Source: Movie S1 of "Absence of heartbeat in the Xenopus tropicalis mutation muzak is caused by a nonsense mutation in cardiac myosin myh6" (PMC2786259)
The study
The authors work with muzak (muz), a recessive mutation from a chemical mutagenesis screen in the frog Xenopus tropicalis. They map it to find the gene responsible and examine how the heart forms and functions in mutant embryos. Frog embryos at these stages can live on oxygen that diffuses in from the water, so they can be followed whatever the state of their circulation.

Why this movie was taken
It is part of the basic description of the mutant, comparing live siblings side by side. Two embryos share one field: a homozygous muz embryo at the top and a wild-type sibling at the bottom. The stage given is 37. The view is ordinary colour light microscopy of whole embryos; no fluorescent marker is described for this movie, so colours are those of the tissue and lighting. The heart is not labelled in the frames seen. Frame interval, real duration and scale are not stated, and no clock is printed.

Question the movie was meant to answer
How does heart activity in the muz embryo compare with that in its wild-type sibling?

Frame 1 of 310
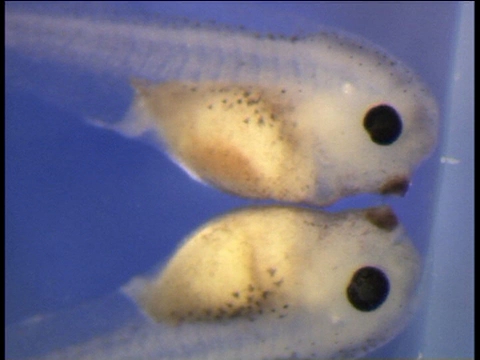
Two sibling tadpoles lie belly to belly, so their hearts sit near each other in the ventral chest, between the cement gland under the head and the yolk-filled gut. In normal Xenopus of about this stage, the heart is a looped tube that has recently begun beating. Pacemaker cells at the venous inflow fire, the action potential spreads between coupled cardiomyocytes, calcium enters their cytoplasm, and myosin pulls on actin in the sarcomeres, driving blood through atrium, ventricle and outflow tract. A mutation could break the rhythm, the conduction, the calcium signal or the sarcomere itself. The movie tests only the output, whether and how each heart moves. Because oxygen diffuses in from the water, even an embryo with poor circulation can build its other organs.

Both embryos have comparable pigmented eyes, cement glands, melanophores and yolky guts, so muz has not grossly stalled development. They differ ventrally: the muz embryo has a clear, slightly bulging chest in front of the gut, possibly a fluid-swollen pericardial cavity, and a ruddy patch on its posterior belly that its sibling lacks, possibly pooled blood. Both would fit weak circulation, but one still frame cannot show whether either heart is beating.

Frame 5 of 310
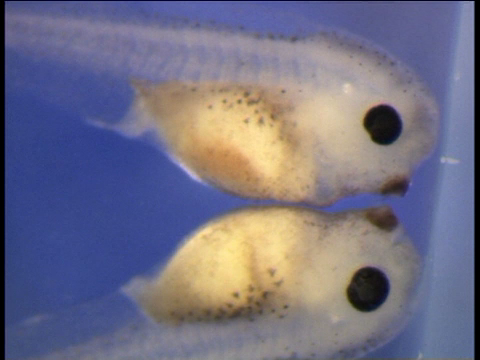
The wild-type heart is already moving. Between the pigment line of the chest wall and the front of the gut, the tissue dims slightly while the strip just in front of it clears, a local change well above the flicker elsewhere in the two bodies. A blood-filled chamber swelling toward the wall as another empties would do this, and so would the whole heart shifting backward. So few frames hold only part of a stroke, so rhythm and phase are still unknown.

The muz embryo's clear chest shows no local change. Its ventral outline keeps its shape, and the ruddy belly patch neither shifts nor fades. This is the first sign of a difference between the siblings, but a resting muz heart could look the same over so short a time.

Neither trunk twitches or swims, so skeletal muscle is quiet and the change in the wild-type chest is not caused by body movement.

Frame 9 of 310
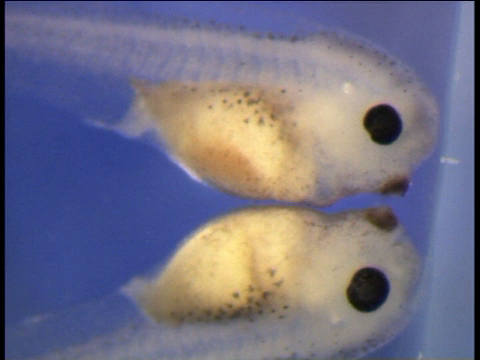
The wild-type heart continues the same stroke. The tissue just in front of the gut darkens further and takes on a pinkish tint beside the pigment line, while the strip toward the head clears. The two zones change in opposite directions, as neighbouring chambers do when one fills from the other, though a heart swinging back and forth beneath the wall would give a similar pattern. The overlying tissue is therefore not too opaque to show the heart.

The muz chest, although clearer, shows no such pair of zones, and its interior and ventral outline stay as they were. The ruddy belly patch keeps its position and extent, consistent with blood that is not moving, although steady flow could look the same at this resolution.

The two heads ease apart by a very small fraction of an eye diameter, perhaps because the swelling wild-type chest pushes on its neighbour where they touch. A pause between beats is still possible in muz.

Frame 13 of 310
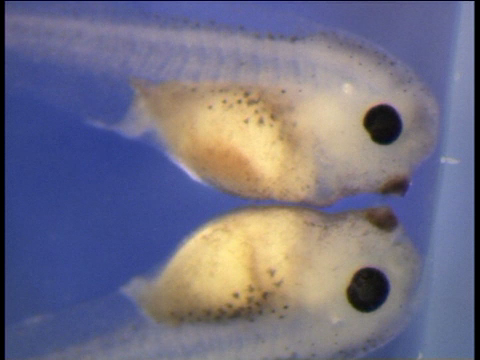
The wild-type heart reaches the turning point of its stroke. The zone in front of the gut is at its darkest and pinkest around frames 11 to 12, then begins to lighten. A reversal in the same small patch of tissue is what a contracting and refilling chamber should give, and slow drift of the body would not. I cannot tell whether the dark phase is filling of the atrium or of the ventricle.

The muz embryo's clear chest passes through the same frames without a local change or reversal. Its vent, fin edge and muscle segments do not twitch, so trunk muscle is quiet.

The muz belly patch again keeps its edges. If it is pooled blood, nothing is visibly pushing or draining it, though its cells are too small to follow here and slow exchange could go unseen. The wild-type heart now provides the working comparison, but less than one full cycle has passed, so a slow muz heart could still be between strokes.

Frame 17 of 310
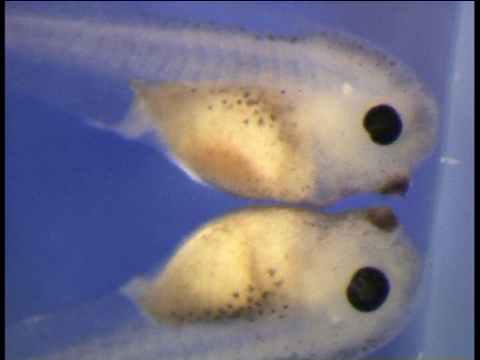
The wild-type heart has now almost completed one beat. The zone in front of the gut lightens back nearly to its starting shade, and the strip in front of it darkens again, so the cycle lasts about 17 frames. Pacemaker firing, excitation and contraction must all work well enough in this embryo to give a stroke that shows through the body wall.

The muz embryo has been watched through nearly the same cycle under the same conditions, and its clear chest gives no counterpart. The ruddy belly patch stays where it was. With the wild-type heart beating beside it, this stillness favours an absent or very weak beat, but one cycle is too short to exclude a long pause. A feeble contraction, or one confined to part of the heart, could also go unseen, especially if the chambers hold little blood to give contrast.

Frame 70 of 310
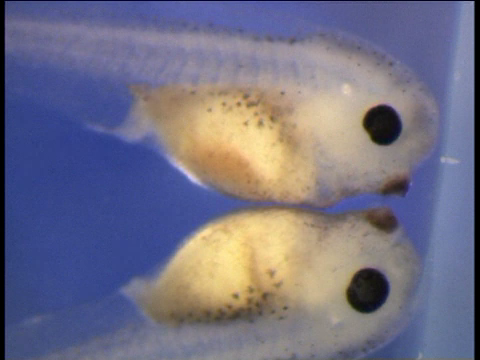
The wild-type heart beats regularly. Since frame 17 about three more cycles have passed, each lasting close to 17 frames. In the latest, the zone in front of the gut darkens to a ruddy shade at about frame 62 and lightens again by the current frame, while the strip ahead of it does the reverse. Two chambers filling in turn would do this, though I cannot separate atrium from ventricle or assign systole with confidence.

The muz chest shows no such local cycle. The whole muz embryo does rock very slightly at the wild-type pace, away from its sibling as the sibling's chest darkens and back again, while the wild-type body rocks the opposite way. Opposite motion rules out camera shake, and bodies touching at the chest would push each other in just this way, so the muz movement is probably passive. Through several wild-type beats, muz shows only an absent or very weak beat of its own. This cannot show whether pacemaking, calcium signalling or the sarcomere fails. The ruddy belly patch keeps its extent, consistent with stagnant blood.

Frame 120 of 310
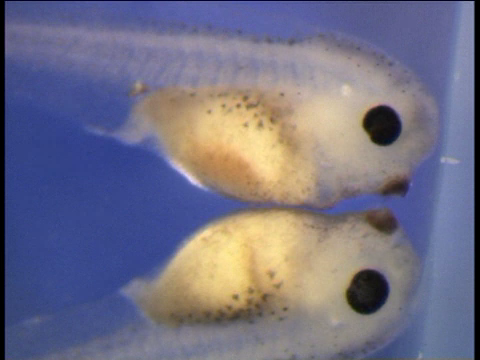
The wild-type heart keeps its rhythm. In the cycle that ends here, the zone in front of the gut is darkest near frame 112 and light again by 120, with the same 17-frame period and about the same depth as before. Three further beats since frame 70 show a steady pacemaker, but not stroke volume or the order of the chambers.

The muz embryo's clear chest still shows no local cycle of its own, so a brief pause is now a less likely explanation than an absent beat or one too weak to see. The ruddy belly patch keeps its place, as stagnant blood would.

A small knob now stands at the upper rear corner of the muz gut, above the vent. It forms gradually from about frame 90, as a pale grain and a brown tip that was already there turn and separate from the gut outline. The muz trunk swings slowly and smoothly toward the sibling without a jerk, so no twitch explains the knob. Loose material turning on the surface or tissue being pushed from the gut are both possible.

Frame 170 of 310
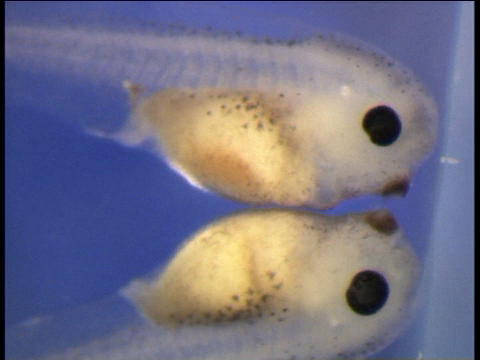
The wild-type heart is still beating at its earlier pace. In the latest cycle the zone beside the pigment line is light, darkens under a pinkish shade near frame 162, then lightens again, as expected if a chamber fills and empties beneath the wall. The muz chest still shows no local cycle of its own, and its belly patch is unchanged. The sibling difference is therefore sustained over about ten wild-type beats, although a very weak muz beat could still escape detection.

The knob behind the muz gut now reaches farther tailward and has a narrow stalk. It shifts slowly relative to the gut, while the trunk continues only a slight, smooth swing. In Xenopus embryos of this age, multiciliated skin cells drive fluid over the body surface, and that flow peaks at about stage 38 (PMC10482390), so cilia may be dragging adherent material here. Extrusion from the gut or a detaching tissue fragment is also possible. Neither ciliary transport nor extrusion would require a heartbeat, and I cannot see the cilia.

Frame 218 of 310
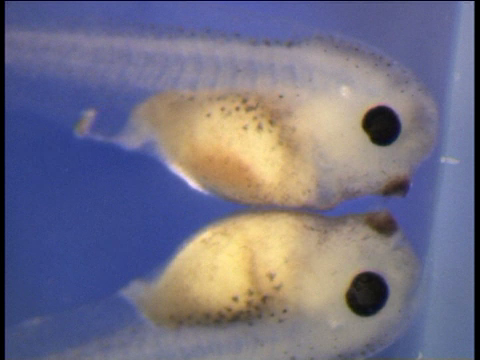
The wild-type heart beats as strongly as before, while the muz heart shows no beat. In the current cycle the zone in front of the wild-type gut is light near frame 204, darkest near 212 to 213 and lightening again by 218, as deep a swing as in earlier cycles. The muz chest has no counterpart, and its ruddy belly patch is unchanged.

The knob behind the muz gut is now a separate particle. It leaves a smooth gut outline behind, tumbles, and from about frame 190 speeds up along a slanting path, tailward and toward the belly side, to the tip of the vent tissue. This weakens my suggestion of gut extrusion and favours loose or mucus-bound material. Its path has no back-and-forth stroke, as ciliary flow would produce. Skin cilia use axonemal dynein rather than cardiac myosin, so they could work despite a heart-muscle defect. Still, the cilia are unseen, and water currents, including flow from the sibling, could also carry the particle.

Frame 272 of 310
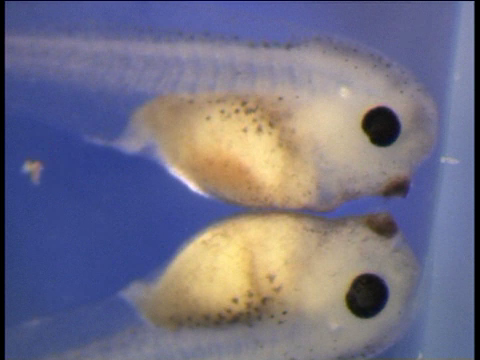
The wild-type heart is still beating while the muz heart shows no beat. In the latest cycle the zone in front of the wild-type gut is darkest near frame 263 and lightens by 271, a swing no smaller than before. The muz chest and belly patch show no counterpart, as expected if little or no blood is being pumped.

The particle has left the vent tissue and now lies in open water off the tail side of the two bellies. It covered most of that path earlier in the interval and slows steadily, moving only about a quarter of an eye diameter over the last 16 frames. Slowing with distance from the skin fits a current driven by epidermal cilia, which weakens away from the surface, although a fading drift of the water would look the same. The vent tissue keeps its tapering tip after the particle leaves, which further supports loose material rather than shed gut.

The muz trunk continues a slow swing toward its belly side, turning about the head, which moves least. It is smooth and without a twitch, so it is probably passive drift or ciliary gliding and does not test skeletal muscle.

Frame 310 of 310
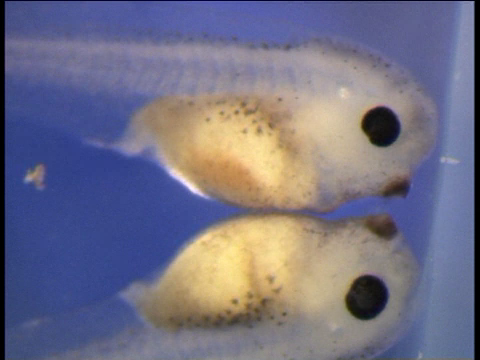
The wild-type heart goes on beating to the end of the movie, while the muz heart gives no visible stroke. In the last cycle the zone in front of the wild-type gut is darkest near frame 298, lightens by about 305, then darkens again as the next beat begins. It has kept this 17-frame rhythm for about 18 beats. The muz chest stays clear, with only the slight rocking passed on by its sibling, and its belly patch keeps its extent, consistent with stagnant blood.

Eye, head and gut remain intact in muz, so the failure looks largely confined to circulation, as oxygen diffusion would allow. A sarcomere defect is a plausible guess, but lost pacemaking, conduction or calcium release would look the same here. A stroke much weaker than the wild type's, or one in chambers holding too little blood to give contrast, is not excluded.

The particle has almost stopped and now creeps slightly toward the wild-type sibling instead of tailward. At this distance weak bulk drift explains it as well as ciliary flow, so it no longer supports ciliary transport.

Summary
In a normal Xenopus embryo of this stage, pacemaker-driven action potentials release calcium in cardiomyocytes, sarcomeres shorten, and the looped heart pumps blood. Here both siblings have well-formed heads, eyes, cement glands and guts. From frame 1, however, the muz embryo has a clear, slightly bulging chest and a ruddy belly patch that its sibling lacks, possibly fluid and stagnant blood.

The wild-type heart beats from the first frames to the last, about 18 times, with a steady period close to 17 frames. Tissue just in front of the gut darkens and pinkens while the strip ahead of it clears, then the two reverse, as chambers filling in turn or a heart swinging under the wall would do. The muz chest shows no such local cycle, and its ruddy patch stays put. The muz body only rocks very slightly at the wild-type pace, in the opposite direction to its sibling, probably because the beating chest pushes on it where they touch.

Both embryos also drifted slowly. The muz trunk swung about three degrees bellyward around its head, and the wild-type head slid away from its sibling by about a fifth of an eye diameter. A particle at the rear of the muz gut, already marked by a pointed tip at frame 1, turned outward from about frame 90, came free and reached the vent tip by frame 218. It slowed in open water by frame 272.

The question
The wild-type heart beats regularly throughout, and the muz heart shows no beat of its own. The movie answers the question well at this resolution. The best evidence is the repeated wild-type cycle, already nearly complete by frame 17, against a muz chest in which almost nothing periodic remains once its passive rocking is allowed for. The wild-type signal is roughly twenty times stronger than what is left in muz, which is close to background. A weak or partial muz beat remains possible, particularly if the muz chambers hold little blood to give contrast. The movie cannot distinguish failed pacemaking, conduction, calcium release or sarcomeres, and without a time scale it gives no heart rate. From outside this movie, the caption of the study's Movie S2 says that a morpholino against myh6, a heart-muscle myosin gene, reproduces muz and leaves only very weak twitching at high magnification. That points to the sarcomere and is a reason not to call the muz heart completely silent.

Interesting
First, the muz embryo keeps a ruddy patch on its posterior belly. Primitive red cells arise in the ventral blood island and normally begin circulating at about stage 35 to 36 (PMC3250481), so these cells may have formed but never been carried away. I am moderately confident that this is blood. Globin in situ hybridisation, or tracking labelled red cells, would test it.

Second, the muz chest is clear and slightly bulging, perhaps from pericardial oedema around a non-pumping heart, or simply because it holds little blood. My confidence in oedema is low: in Xenopus embryos whose hearts failed to form, gross oedema followed only after stage 40 (PMC3157588). Sections, or optical imaging with a cardiac-muscle label, would distinguish fluid from altered tissue and show whether sarcomeres assemble; calcium imaging would show whether the muscle is still excited.

Third, the particle's path and the smooth drift of both bodies could reflect working skin cilia despite the heart defect, since ciliary flow in Xenopus peaks near this age (PMC10482390). My confidence is low, because water currents could cause both and the particle later drifted toward the sibling. Tracer beads beside live, fixed and cilia-disrupted embryos would test this.

